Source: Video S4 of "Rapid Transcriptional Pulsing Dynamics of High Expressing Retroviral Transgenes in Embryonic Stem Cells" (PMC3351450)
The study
The authors use the MS2 system to follow, in living mouse embryonic stem (ES) cells, transcription of a single-copy retroviral transgene in which a human EF1α promoter drives mRFP fused to an array of MS2 stem-loops. Transiently transfected MS2-EGFP with a nuclear localisation signal binds the stem-loops in the RNA. Unbound protein gives a diffuse nuclear background, and accumulated new transcripts appear as a bright focal dot at the transgene.

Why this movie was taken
To follow transgene transcription sites in 3D in asynchronously dividing cultures, where a locus may already have been replicated. The caption says Clone 3A10 (16 stem-loops), but the text cites this video with a figure panel of Clone B6 (24 stem-loops), so the clone is unsure. Single panel, EGFP shown in grey; spinning disc confocal, 63x, deconvolved, each frame an extended-focus view of 61 planes. The printed clock runs from 0 to about 37 min over 90 frames, about 25 s apart if evenly spaced. Scale bar 8 µm.

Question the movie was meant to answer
What do the MS2-EGFP focal signals in a nucleus look like over time, in number, brightness and position?

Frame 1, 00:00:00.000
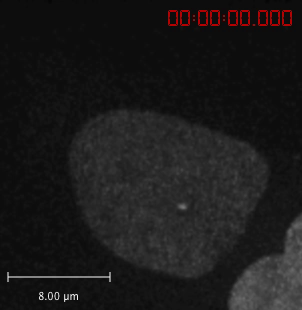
RNA polymerase II is transcribing the transgene in this ES cell nucleus, or has done so within the last few minutes: MS2-EGFP is concentrated in one compact focus well inside the nucleus. The EF1α promoter drives an mRFP transcript carrying 16 or 24 stem-loops, depending on the clone. MS2 coat protein is known to bind each loop as a dimer, so each nascent RNA can gather dozens of EGFPs. The focus therefore reports RNA held at the gene, which rises with initiation and falls as transcripts are released, and it does not mark the DNA itself. A silent locus would be invisible.

The rest of the protein, kept nuclear by its localisation signal, fills a smooth-edged nucleus about 15 µm across, which fits interphase. The neighbouring nuclei are brighter, probably because transient transfection gave them more MS2-EGFP; no clear focus stands out in the parts visible.

A single-copy gene should give one site before replication and up to two afterwards, on sister chromatids. The focus is slightly elongated, which could mean two close sisters, but one site could look the same, and the projection hides separation in depth. Following its number, brightness and position should help distinguish these, and show whether transcription is steady or intermittent.

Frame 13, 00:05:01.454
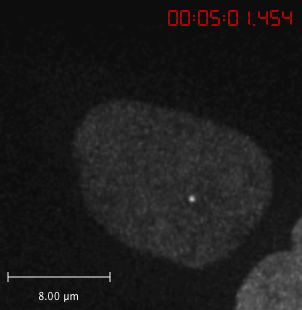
The transgene has probably already been replicated in this nucleus, and both sister copies appear to be transcribed. The MS2-EGFP signal shows a brighter and a fainter dot about 0.7 µm apart at 0:25, and two dots of similar brightness 0.5–0.6 µm apart from 1:15 to 2:05. This strengthens the earlier idea of close sisters, although a cluster of RNA just released beside a single gene could briefly look the same. The two dots together hold roughly one and a half times the light of the first minute, so RNA polymerase II has probably loaded more RNA onto the pair. The faint, spread signal at 0:50 holds no less light than at 0:00, so it is not evidence of a dip.

The pair then closes up through elongated shapes whose long axis changes, and by 5:01 it is one round, much brighter spot. Its total light is no greater than that of the pair, so this brightening comes from overlap, not new initiation. Sister loci are held near each other by cohesin but still jiggle with the chromatin, so the two have probably moved together or lined up in depth, where the projection would merge them.

The site keeps roughly its interior place as the nucleus shifts and reshapes slightly, so locus movement within the nucleus is small.

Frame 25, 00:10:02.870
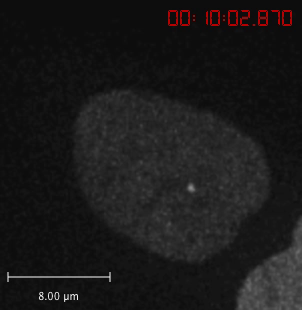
RNA polymerase II has probably kept reinitiating on the transgene through these five minutes, since an MS2-EGFP focus is present at every time point. Nascent transcripts typically stay at their gene for only a few minutes (a residence time of about 3.5 min was used for endogenous genes in mouse ES cells [PMC4801054]), so replacement with new RNA is likely, though slow release could also prolong the signal. The RNA load also rises: the focus at 8:47–9:12 is the brightest so far and holds more than one and a half times the light it held a minute earlier, so this brightening is not just compaction.

The site still never separates into two clear dots. It stretches along one axis at 5:26 and another at 6:41–7:07, is compact again by about 8:00, then is dimmer and broader at 10:02. Jiggling, cohesin-linked sisters would give this, but so would uneven RNA around one gene. The total light at 10:02 is about the same as 25 s before, so that last dimming is mostly spreading of the signal. The diffuse nuclear protein dims little, so bleaching is a poor explanation.

The nucleus shifts and becomes slightly indented on the side facing its neighbour, and the locus is carried along, with only a few tenths of a micrometre of apparent movement of its own.

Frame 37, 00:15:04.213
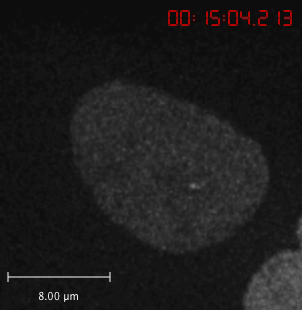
The transgene now holds less nascent RNA, probably because RNA polymerase II is initiating less often while finished transcripts are released. The MS2-EGFP focus is compact and bright at 10:53, falls to about a third of its total light by 12:58–13:23, little above the nuclear background, and recovers to roughly half by 13:48–15:04. Spreading alone does not explain this, since the summed light falls too, and the site is round yet still dim at 14:13. The diffuse protein stays about as bright, which argues against bleaching or a shortage of coat protein. The locus never clearly falls silent, so this is a lower output, not a proven off period.

The signal has a brighter and a fainter part about 0.5 µm apart at 11:43, and two parts again 0.5–0.6 µm apart at 13:23 and 13:48. Sisters unequally loaded with RNA would look like this, and its return makes RNA leaving one gene a less likely explanation.

The nucleus loses its indentation and shifts about 0.5 µm, while the focus moves slightly in a different direction. The resulting half-micrometre displacement within the nucleus could reflect chromatin movement or nuclear reshaping and rotation.

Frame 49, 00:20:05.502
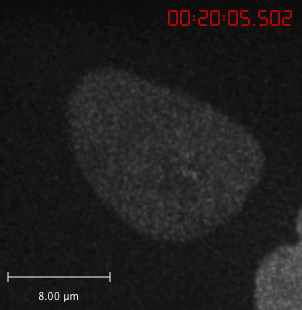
Both sister copies of the transgene now probably show themselves, after an apparent gap in output. One compact MS2-EGFP focus brightens at 15:54, then from 16:19 to 17:09 nothing stands out from the nuclear texture beyond perhaps a faint, diffuse patch. This first apparent gap covers three time points; only the middle image is noticeably softer, so it probably reflects RNA released faster than RNA polymerase II replaced it, although a weak site could be missed.

Two very faint dots appear at 17:34, cannot be resolved at 17:59, are clear and similarly bright at 18:25, and persist 0.8–0.9 µm apart until they become barely visible at 19:40. A spacing that holds for over a minute fits replicated loci better than RNA drifting from one gene. Both copies therefore regain visible RNA at about the same time, perhaps by chance or through a shared regulatory state. Their later dimming is not clear RNA loss, because from 18:25 to 19:15 the dots broaden while their summed light stays about the same. By 20:05 the signal is irregular and barely above background, so neither site is secure.

The nucleus shifts about 1 µm with little change of shape, carrying the loci along. The diffuse protein persists, which argues against bleaching.

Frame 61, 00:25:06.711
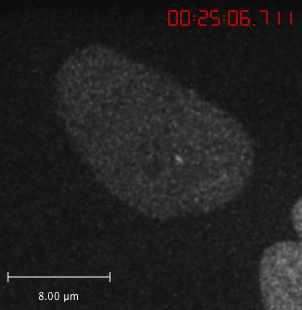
Both sister copies of the transgene probably keep transcribing, come together and then reload with nascent RNA. The MS2-EGFP signal shows two faint dots again at 20:55, about 0.9 µm apart, close to their spacing at 18:25–19:40. This makes two replicated loci more likely, and suggests that the irregular signal at 20:05 was a faint state of the pair. The dots lie about half as far apart by 21:45, reopen to about 0.7 µm at 22:11, and by 23:26 form one elongated focus with a brighter and a fainter part, so the copies may carry unequal RNA. Sister loci in other cells likewise alternate between resolved and unresolved states within minutes, in late G2 (PMC6504890).

From 23:26 the focus brightens, and by 24:16 it is single, compact and much brighter; it stays bright but slightly elongated at 25:06. Its total light roughly doubles over this time, so overlap of two weak sites cannot be the whole explanation and renewed initiation by RNA polymerase II is likely.

The nucleus narrows, lengthens and moves about 1.6 µm away from its neighbour. The locus moves about 1.4 µm, so it is mostly carried along, with a lag small enough to come from nuclear reshaping.

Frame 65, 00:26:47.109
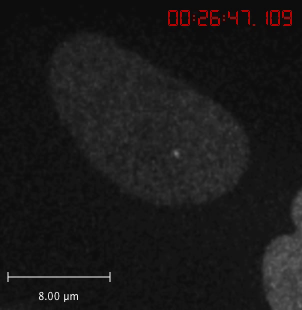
Both sister copies of the transgene probably remain loaded with nascent RNA and lie too close together to resolve reliably. RNA polymerase II is likely still initiating, because the MS2-EGFP focus persists at every time point and its bright phase, begun at 24:16, now exceeds two minutes. The focus rounds up by 25:31, is small and compact at 25:56, spreads into an irregular, partly two-lobed shape at 26:22 with parts about 0.4–0.5 µm apart, and is compact again at 26:47. Jiggling, cohesin-linked sisters would do this, though uneven RNA around one gene could too.

The diffuse protein looks dimmer and smoother at 25:31 and 26:47, in the neighbouring nucleus as well, so this is an imaging difference, and the focus's sharper contrast then need not mean more RNA.

The nucleus moves on by nearly 1 µm, keeping its tapered shape, while the locus moves only about 0.5 µm. The neighbour also shifts, so some of this may be drift; the lag still suggests nuclear reshaping or rotation.

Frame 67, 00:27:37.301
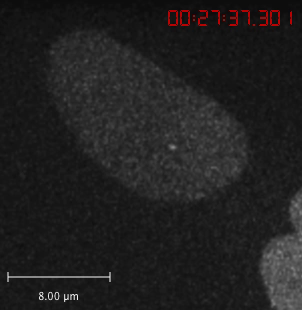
The transgene is probably losing nascent RNA. The MS2-EGFP focus is small, compact and bright at 27:12, then dimmer and stretched by 27:37 along a different axis from its slight elongation at 26:47. Its total light falls by about half from 26:47 to 27:37, so the dimming is probably more than spreading of the same signal: RNA polymerase II has likely slowed initiation while finished transcripts are released. The bright peak at 27:12 is light packed into a smaller spot, not extra RNA. With a weak site and two time points, this does not yet prove that the bright phase, now over three minutes long, is ending. The stretched shape would fit two cohesin-linked loci shifting relative to each other, or uneven RNA around one gene; no second dot separates. The diffuse protein looks brighter and grainier again in both nuclei, which supports the earlier view that its dimming was an imaging difference.

The nucleus keeps its tapered shape and moves about 0.3 µm further from its neighbour. The locus moves about 0.6 µm in much the same direction, making up part of its earlier lag, as expected if it is tied to chromatin that deforms or rotates with the nucleus.

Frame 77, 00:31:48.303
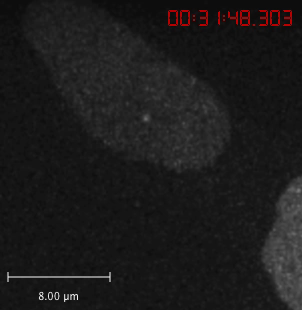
The bright phase does end: the transgene loses most of its visible nascent RNA and then reloads, probably as transcripts are released and RNA polymerase II initiates again. The MS2-EGFP focus is barely above the nuclear background at 28:27, still faint and stretched at 28:52, weak at 29:17, compact and clearer by 29:42, and strong by 30:58, when it holds two to three times the light of the lowest point. The diffuse protein does not dim during the dip, so neither bleaching nor scarce coat protein explains it. The round focus at 31:48 stands out partly because the background is dimmer in both nuclei, so it need not hold more RNA. No second dot resolves; sisters may overlap, or one may carry most of the RNA.

The nucleus narrows along most of its length and travels a little over 2 µm, so that its leading tip reaches the border of the imaged area. The neighbour's cleft fills out without comparable travel, so this is cell movement or reshaping rather than drift. The locus moves about 3 µm, mostly carried along, and ends about 0.8 µm further from the blunt trailing end, probably through nuclear deformation or rotation.

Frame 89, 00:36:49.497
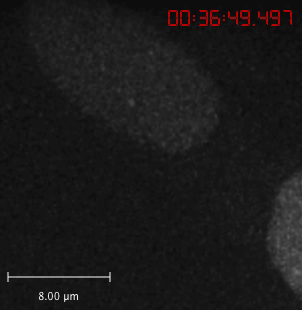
The transgene's nascent RNA declines slowly, probably because RNA polymerase II is still initiating but no longer fully replaces the transcripts released. The MS2-EGFP focus is clear at 32:38 and brightest at 33:03. At 33:28 it is an irregular patch barely above the texture of a grainier image, but holds about as much light as the minute before, so this is spreading of the signal rather than a sudden fall. A fainter, more compact spot follows from 33:53, is clearer at 35:09, irregular at 35:59, and a dim single dot at 36:49, when its light is about half that at 32:38. The diffuse protein, measured above background, is by now about half as bright as when imaging began and about a third lower in the neighbour, so bleaching probably contributes to the site's weakness, although it changes little from 32:38 to 36:49. Sisters never resolve here; a second speck at 34:43 is no brighter than the nuclear texture. The evidence for two copies rests on the earlier pairs.

The nucleus advances about 2 µm by 35:59, then it and the neighbour shift back 0.6–0.7 µm by 36:49, which is probably field drift. Its leading tip lies at or beyond the imaged area. The locus is carried along almost equally. Across the movie so far, output fluctuates over minutes, while the locus remains in the nuclear interior without clear long-range movement of its own.

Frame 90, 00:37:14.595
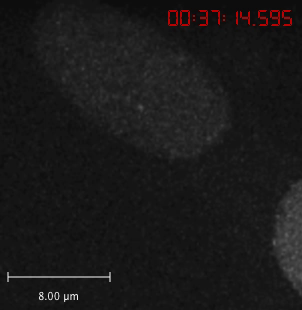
The transgene probably still holds a little nascent RNA, with no sign of either renewed loading or complete loss over these 25 seconds. The MS2-EGFP focus remains one small, dim dot, perhaps slightly elongated, and its brightness differs from the last frame by no more than the usual flicker. Persistence over so short an interval does not require new initiation by RNA polymerase II, because transcripts already at the gene could supply the signal. No sister pair resolves.

The locus, its nucleus and the neighbouring nucleus all shift by roughly 0.6–0.9 µm in a similar direction, continuing the return that began by 36:49. This is probably field drift or a shared movement of the cells, not chromatin motion; the locus keeps its place within the nucleus. The small bright spot at the neighbour's edge appears only now, so it is not secure evidence of a transcription site there. The movie thus ends with the site weak but still detectable. Set against the diffuse protein, which has also dimmed by about half, its light is similar to that of the first minute, so the final weakness is not proof of unusually low output.

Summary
In this ES cell nucleus, RNA polymerase II makes mRFP RNA whose stem-loops gather MS2-EGFP, so the focus reports RNA held at the transgene, the balance between initiation and release. RNA is present from 0:00. Two dots at 0:25, 1:15–2:05, 18:25–19:40, 20:55 and 22:11 probably are replicated sister copies, which otherwise lie too close to resolve. RNA load, judged by total light at the site, rises and falls over minutes: it increases from the first minute to 1:15–2:30, peaks at 8:47–9:12, is low at 12:58–13:23, not detectable as a spot at 16:19–17:09, roughly doubles by 24:16, falls from 26:47 to a minimum near 28:52, returns by 30:58, and declines slowly after 33:03. Some changes in sharpness, such as the brighter spot at 5:01 and the patch at 33:28, are the same light gathered or spread. The diffuse protein persists through the main dips, so bleaching or scarce coat protein explains them poorly. Over the whole movie, however, it loses about half its brightness, so late sites look weaker than early ones. Meanwhile the nucleus narrows from about 12.5 to 8.5 µm, lengthens and moves several micrometres away from its neighbour, probably by cell movement and reshaping plus some drift, and carries the locus along in its interior.

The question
The movie answers this partly. Number: the nucleus usually shows one focus, sometimes elongated (0:00, 25:06), and at times two dots about 0.5–0.9 µm apart (1:40, 18:25, 20:55). Two sister copies are the likeliest reading: in other cells, marked sister loci also alternate between resolved and unresolved states within minutes, in late G2 (PMC6504890). Unresolved copies, silent copies and released RNA still limit the count, and the projection hides depth. Brightness: it fluctuates clearly over minutes (compare 9:12, 13:23, 16:44, 24:16, 28:52 and 30:58), but weak sites approach background, so true off periods are unproven. Position: the locus stays interior, with apparent displacements of about 0.5–1 µm that nuclear rotation or reshaping could produce. One nucleus cannot show how common this is, although a Clone B6 nucleus from the same study also loses its focus for minutes and later shows two dots more than 1 µm apart.

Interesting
1. After the gap at 16:19–17:09, both dots become visible within about a minute and are similarly bright at 18:25. Sister copies might share a regulatory input, but chance could do the same, and alleles of Oct4 and Nanog in mouse ES cells fire independently in G1 (PMC4801054). Confidence is low; the dots' later fading is mostly blurring. Tracking both sites in the original 3D stacks across many S/G2 nuclei, against a constant nuclear reference, would test it.

2. The widest pairs (0.8–0.9 µm) occur when RNA is low, and the pair merges while total light roughly doubles (24:16). Sister spacing might vary with transcription, but the pair at 1:15–2:05 is resolved while RNA is high, so the link is not strict. Confidence is low. Labelling the DNA beside the transgene, with a replication marker such as PCNA, would measure spacing independently of RNA; blocking initiation would test cause.

3. As the nucleus narrows and travels, the locus lags (25:06–26:47), catches up, and ends about 1 µm further from the blunt trailing end than it began. The chromatin may deform unevenly, or the nucleus may rotate. Confidence is high for the shape change and low for its effect on the locus. Chromatin landmarks tracked in 3D, with actomyosin inhibition, would separate these and show whether deformation affects transcription.

